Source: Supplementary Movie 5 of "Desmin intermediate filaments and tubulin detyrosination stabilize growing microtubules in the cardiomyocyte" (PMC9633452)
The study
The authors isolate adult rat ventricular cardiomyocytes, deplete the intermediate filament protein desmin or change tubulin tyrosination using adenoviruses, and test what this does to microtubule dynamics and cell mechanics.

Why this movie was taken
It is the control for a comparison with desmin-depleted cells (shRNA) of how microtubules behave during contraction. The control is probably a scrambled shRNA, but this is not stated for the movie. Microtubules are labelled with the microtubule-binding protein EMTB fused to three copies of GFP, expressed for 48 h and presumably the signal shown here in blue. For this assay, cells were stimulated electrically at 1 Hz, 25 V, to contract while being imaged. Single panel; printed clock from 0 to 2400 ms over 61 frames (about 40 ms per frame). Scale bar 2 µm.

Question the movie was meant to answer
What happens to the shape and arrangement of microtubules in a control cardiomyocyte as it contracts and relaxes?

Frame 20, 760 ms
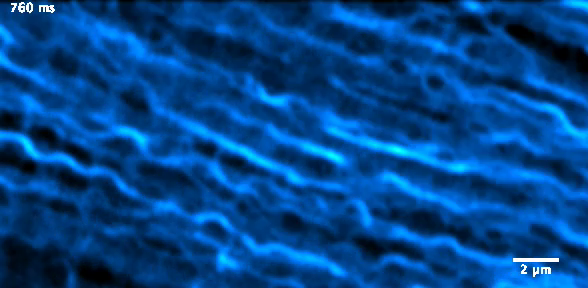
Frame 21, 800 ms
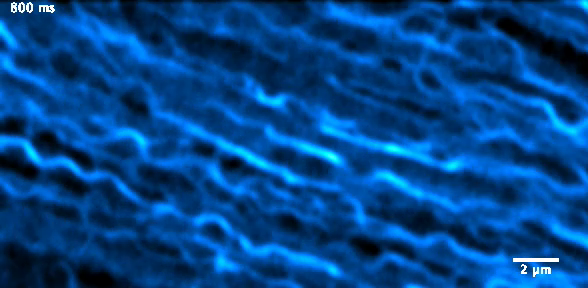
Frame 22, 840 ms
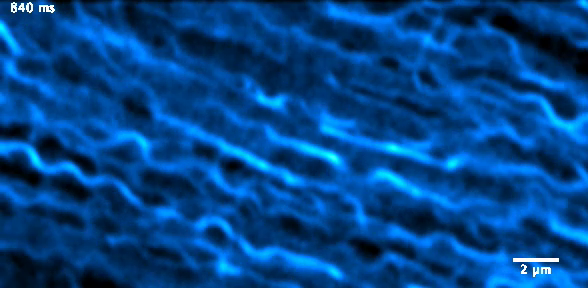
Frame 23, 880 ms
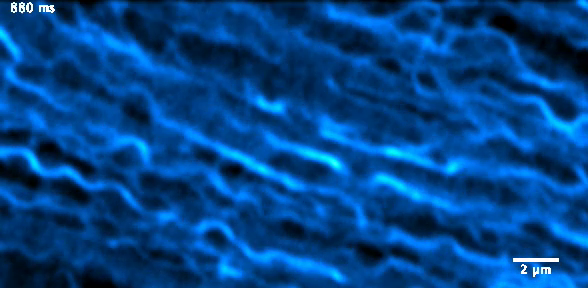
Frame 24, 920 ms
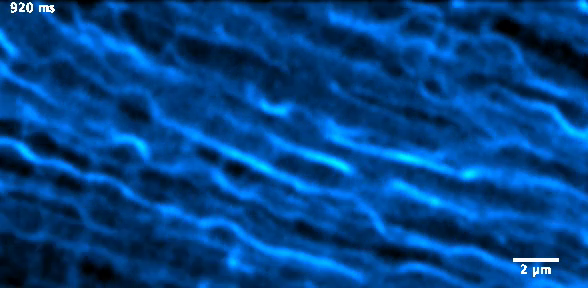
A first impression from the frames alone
Buckle shapes are nearly the same on two successive beats. Seen: frames 21 and 47 show the same bundles buckling to the same side, with crests, hooks and arches in almost the same places, although the second twitch is slightly smaller. Known: an ideal straight rod under axial load may buckle to either side. Inference: the mode is preset by anchors, compartment walls, neighbours or residual curvature, so the same lattice sites may be strained at every beat. If so, lasting mechanical hot spots for tubulin modification or repair could exist. Only two beats were captured.

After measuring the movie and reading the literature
Heart-cell microtubules buckle alike on consecutive beats
In one beating rat heart cell, filmed for two beats one second apart, bundles of microtubules bent to almost the same shapes, sides and places both times; why they do so was not tested.

First, the limits. The comparison rests on one control cell and two beats. No anchor marker, longer train or perturbation exists in these files, so the cause is untested; the supplementary figure of this experiment could not be displayed, only its legend read.

A heart cell's microtubules must shorten with the sarcomeres at every beat, and they do so by buckling. The question is whether bundles choose their bends afresh or fall into the same ones. In this cell they fall into the same ones. At matched phase the buckled fields agree almost as well as resting frames do (0.92-0.95, against 0.93-0.98 at rest and 0.03-0.35 for rest against peak). On the waved bundle, 9 of 9 crests and troughs of frame 21 recur in frame 47 within 5 pixels, about 0.2 µm, and the profiles correlate at 0.98. Over the field 99.5% of strongly displaced bundle pixels move to the same side, with shifted controls near zero. The match is not perfect: frame 47 has two further small bends, and the difference between beats in the flow is nearly half the signal. Frames are not duplicated.

The explanation is probably ordinary. Bundles persist for a second among the same attachments and organelles, so similar shortening gives a similar shape. Faint resting bends hint at the buckle only after an axial shift, barely beyond their null, so the role of residual curvature is unsettled. Memory of the previous beat is not excluded.

The desmin-depleted cell, called more chaotic in the paper, also repeats its local shapes at matched shortening: 0.90 between beats, 0.93 at rest, 0.55 for rest against peak. Optical flow there agreed less (r = 0.48-0.58, 75-95% same side) and its larger first peak has no partner. With one cell and a 40-50% knock-down, this says only that partial desmin loss need not abolish the repeat.

The paper reports stereotyped wavelengths and measures a rest and a peak shape; the text and legends I read do not compare beats. A 2026 review already says anchored microtubules are forced into repetitive buckling modes at each contraction. What is left is the crest-by-crest measurement. Two founding papers could not be opened and may hold it.

Lasting hot spots for damage or modification remain speculation; curvature promotes tubulin incorporation in other systems. Tens of beats with a Z-disc marker, matched for shortening, would decide whether the bends last.

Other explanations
1. Duplicated, looped or averaged frames: against, all frames differ, bleaching continues, twitch 2 is sampled at another phase. Under 0.02.
2. Static background makes the match: against, rest v peak is 0.03-0.35 and displacement nulls are about 0. Under 0.02.
3. Bundles are carried by myofibrils and mitochondria that deform reproducibly. Not separable here; it is one form of preset. About 0.35 as main contributor.
4. Desmin tethers alone set the mode. Against as sole cause: the one depleted cell also repeats (blocks 0.897 for 24 v 55, 0.893 for 30 v 58; rest v rest between beats 0.926; rest v peak 0.55). Weak evidence, because knock-down is 40-50%. For a desmin role: other depleted pairs are lower (24 v 54 0.832, 25 v 55 0.846, 25 v 56 0.863), but beat sizes differ. About 0.15.
5. Memory from the previous beat or incomplete recovery. Whole-frame rest correlation to frame 1 falls to 0.96 then 0.86, drift included. Not excluded; about 0.1 to 0.15.
6. Independent random side at each beat, everywhere: not compatible with 9 of 9 extrema on one bundle and 98-99.5% of displaced pixels in this cell. Occasional switching over a longer train is not excluded.

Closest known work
Nearest opened: PMC13070253 (2026 review, passages): Z-disc-anchored microtubules are 'passively forced into repetitive bending and buckling modes during each contraction', and it mentions repetitive bending together with damage. Same idea; no crest-by-crest measurement in the passages read.
PMC9633452 (source, opened): same data, stereotyped wavelength and tethering; no beat-to-beat comparison in the text read.
Left as new: only the measurement that crest place and side recur, in one control cell and one desmin-depleted cell, one pair of beats each.
Not openable: PMC5441927 (Robison 2016) and PMC2064180 (believed Brangwynne 2006). These are the likeliest places for a prior statement, so novelty is not established.
PMC3187798 (passage): figure of a microtubule buckling in beating heart cells; no beat comparison there. PMC9039000 (passages): review of buckling and desmin. PMC13159159 (passages): curvature raises tubulin incorporation in vitro and in PtK2 cells; not cardiac cycling.

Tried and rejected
Duplicate frames and static background: rejected. Optical flow in the desmin-depleted cell went against or did not support a close repeat: r = 0.58 and 94.5% same side (670 px) for 24 v 55; 0.48 and 74.8% (206 px) for 23 v 54; 0.38 and 84.8% (66 px) for 22 v 53. The flow warps poorly there (0.83-0.89), so I relied on block matching, which allows each block its own shift (median 8-9 px) and therefore tests local shape, not exact place. That cell's beat 1 peak (frames 26-27) matches nothing in beat 2 (best 0.60 for frame 26 and 0.06 for 27); beat 1 shortens more, so this is neither repeat nor failure. Frame 48 trace discarded. MOESM2-5 not opened. Damage, repair and tubulin modification cannot be tested here.

